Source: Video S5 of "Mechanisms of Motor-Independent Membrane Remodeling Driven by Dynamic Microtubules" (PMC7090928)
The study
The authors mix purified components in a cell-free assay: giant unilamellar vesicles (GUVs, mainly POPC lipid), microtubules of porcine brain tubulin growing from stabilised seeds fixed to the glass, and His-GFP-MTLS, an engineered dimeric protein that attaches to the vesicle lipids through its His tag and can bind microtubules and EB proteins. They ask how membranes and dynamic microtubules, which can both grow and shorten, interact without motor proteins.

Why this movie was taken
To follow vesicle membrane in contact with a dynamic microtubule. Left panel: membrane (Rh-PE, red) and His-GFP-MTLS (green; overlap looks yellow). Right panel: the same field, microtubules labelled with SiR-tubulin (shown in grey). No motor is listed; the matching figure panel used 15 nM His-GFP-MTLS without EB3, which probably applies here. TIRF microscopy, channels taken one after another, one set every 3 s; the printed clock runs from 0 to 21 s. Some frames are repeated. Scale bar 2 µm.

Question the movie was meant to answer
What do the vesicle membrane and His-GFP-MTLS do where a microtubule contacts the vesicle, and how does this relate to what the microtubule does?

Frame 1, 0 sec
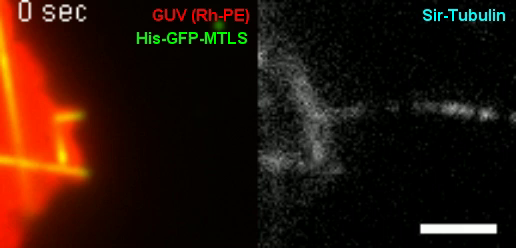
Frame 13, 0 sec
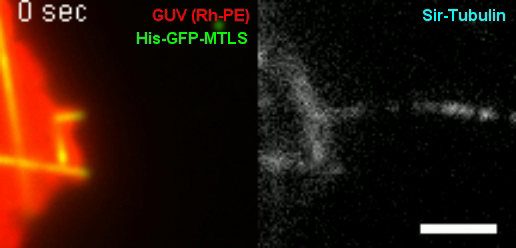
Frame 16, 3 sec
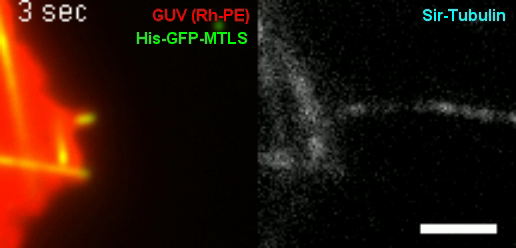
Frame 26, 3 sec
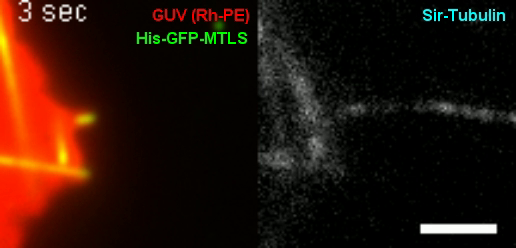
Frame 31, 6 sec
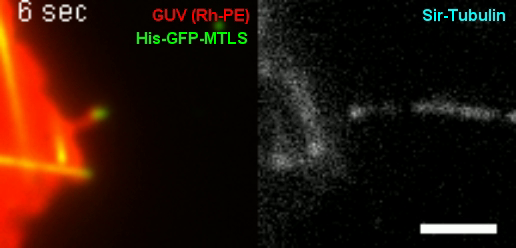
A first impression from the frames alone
A compact linker patch carries a membrane tube away from the vesicle as the microtubule loses its near end, without a motor. Seen: by 6 s the near tubulin end and the His-GFP-MTLS patch coincide. The patch then moves outward without lengthening while a linker-poor Rh-PE tube of about 1.6 µm forms behind it, and the distant shaft stays in place. Known: coupling to shortening microtubule ends is established for some protein complexes, but the coupler here is a set of mobile dimers in a fluid bilayer that can lose and gain members. Inference: linkers rebinding ahead of the retreating end act as a slip-clutch. Pushing by curling protofilaments is not excluded. The background asks about this behaviour, so it is probably the main intended result; its mechanism is still open.

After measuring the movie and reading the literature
Shrinking microtubule end tows a membrane tube
With no motor protein listed, a small patch of linker molecules stays near the end of one shortening microtubule and draws a thin membrane tube out of a vesicle; this is the result the authors themselves report from this movie.

A shortening microtubule can pull. The question is whether a set of non-motor proteins, free to drift in a fluid membrane, can hold near its end well enough to draw out a tube.

Three deciding tests cannot be run on these files: stabilised microtubules, a linker that cannot bind them, and faster imaging. A fourth, whether linker number sets speed, was run and came out against that idea.

In 1 of 1 upper contact, over eight real time points, the His-GFP-MTLS patch shortens from 0.71 to about 0.3 µm, its front advances 1.63 µm, and a thin membrane tube forms behind it. Tubulin disappears in order as the patch passes, while the far shaft moves axially by no more than 0.013 µm. The tube touches the microtubule line only at its tip; in the sliding movie linker lies along the whole tube. Towing by a shortening end is the best reading. Some measurements go against it: patch and tubulin are offset by about 0.2 µm at 3 s, no tubulin is detectable under the patch at 18 s, and the shaft ahead dims late on.

The authors report exactly this. Figure 3E is the same event, Figure S4E a second, and Figures 3F, 3H and 7I add rates, probabilities and forces. Their text names the linker-rich tip and suggests a protofilament power stroke.

The slip-clutch idea is only partly supported. The front advances more than twice the first footprint on an unmoving shaft, so the contact shifts onto new lattice; whether by rebinding, diffusion or pushing is not seen. The nearest other paper opened, on NDC80, favours disassembly force for a different, rigidly mounted coupler.

What the passages read do not state is that the patch fades. Its net GFP falls 72% between 6 and 18 s, unevenly, while Rh-PE behind falls 16% and neighbouring GFP changes little. The rear edge slows from 11.8 to 3.3 µm/min, and by 21 s the tube is gone with the shaft still present. It is tempting to join these into wear and rupture, but the correlation of patch brightness with speed vanishes or reverses when the common time trend is removed, and the second published event shows no evident fading by eye. Fading is thus seen in 1 of 2 events, and its part in the release is untested.

In 0 of 3 other movies opened did the sampled frames show a clear outward pull. The finding is real, but it is the paper's own main result for this movie.

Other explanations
1. Adhesive spreading along an intact shaft, about 7%. Against: ordered tubulin loss, tip-only linker, tube off the microtubule line. For: front speed overlaps the paper's sliding speeds (Figure S4B), and the paper's sliding also slows as tension rises.

2. The filament slides and carries the membrane, about 1%. Against: far-shaft axial shift at most 0.013 µm. Its patchy label makes it an imperfect fiducial.

3. Bleaching, focus or height makes the patch fade, about 5%. Against: neighbouring GFP patches and Rh-PE change little.

4. Tubulin loss is dye flicker or tilt out of the TIRF field, about 8%, overlapping with 1. For: patchy label, permanent gap, late dimming ahead. Against: loss follows the patch in order without recovery.

5. Within the main explanation, slip-clutch rebinding versus push by curling protofilaments: cannot tell at 3 s. The paper suggests a power stroke; NDC80 work favours disassembly force for that coupler.

6. Release because the end outran the patch, or because of a lattice defect at the dark gap: cannot tell.

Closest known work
PMC7090928 (source, opened): the same event with the same explanation. Left over: numbers for patch shortening, linker fading, slowing and release in 1 event.

PMC5940359 (opened in passages), nearest other paper: groups of NDC80 complexes track shortening microtubules; beads in a trap stall, then detach or rescue; the authors argue for disassembly force rather than biased diffusion. Same: multivalent non-motor coupling and detachment under load. Differs: fixed couplers on a rigid bead, no membrane.

PMC12407084 (abstract opening only): Ndc80 as a sliding molecular clutch; no membrane.

PMC9859758 (abstract opening only): a multivalent +TIP body persists on growing and shrinking ends; no membrane tube.

The cellular dTAC study (source reference 9) and artificial-peptide study (reference 52) were not opened; known here only through the source.

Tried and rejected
Linker number sets shortening speed: not supported after removing the time trend (rear r=-0.55, p=0.25; front r=0.07, p=0.90). Raw net GFP against the next rear speed was also not significant (rho 0.80, p=0.10, n=5).
Filament sliding: rejected by far-shaft registration. Left-panel cross-correlation gave an apparent -2 to -3.7 px x shift after the first image along a near-vertical microtubule and changing GUV; not used as a fiducial, so small drift of that panel is not fully excluded.
Bleaching or defocus: rejected, though whole-panel GFP did fall from 850 to about 775 thousand units, mostly after the first image.
Seed in the dark gap: no red signal above about 0.6 grey levels through 12 s; no seed located.
GFP leading the membrane end by 0.07-0.10 µm: not used, as channels are sequential and registration is not known that finely.
An arm with a bright GFP tip moves outward at the upper left of mmc5, frames 7-19: no visible sign of a shortening microtubule, so not counted as a repeat.
The 0-3 s intensities overlap the GUV and the 21 s automatic peak sits on the rim; excluded from the linker-loss figure.

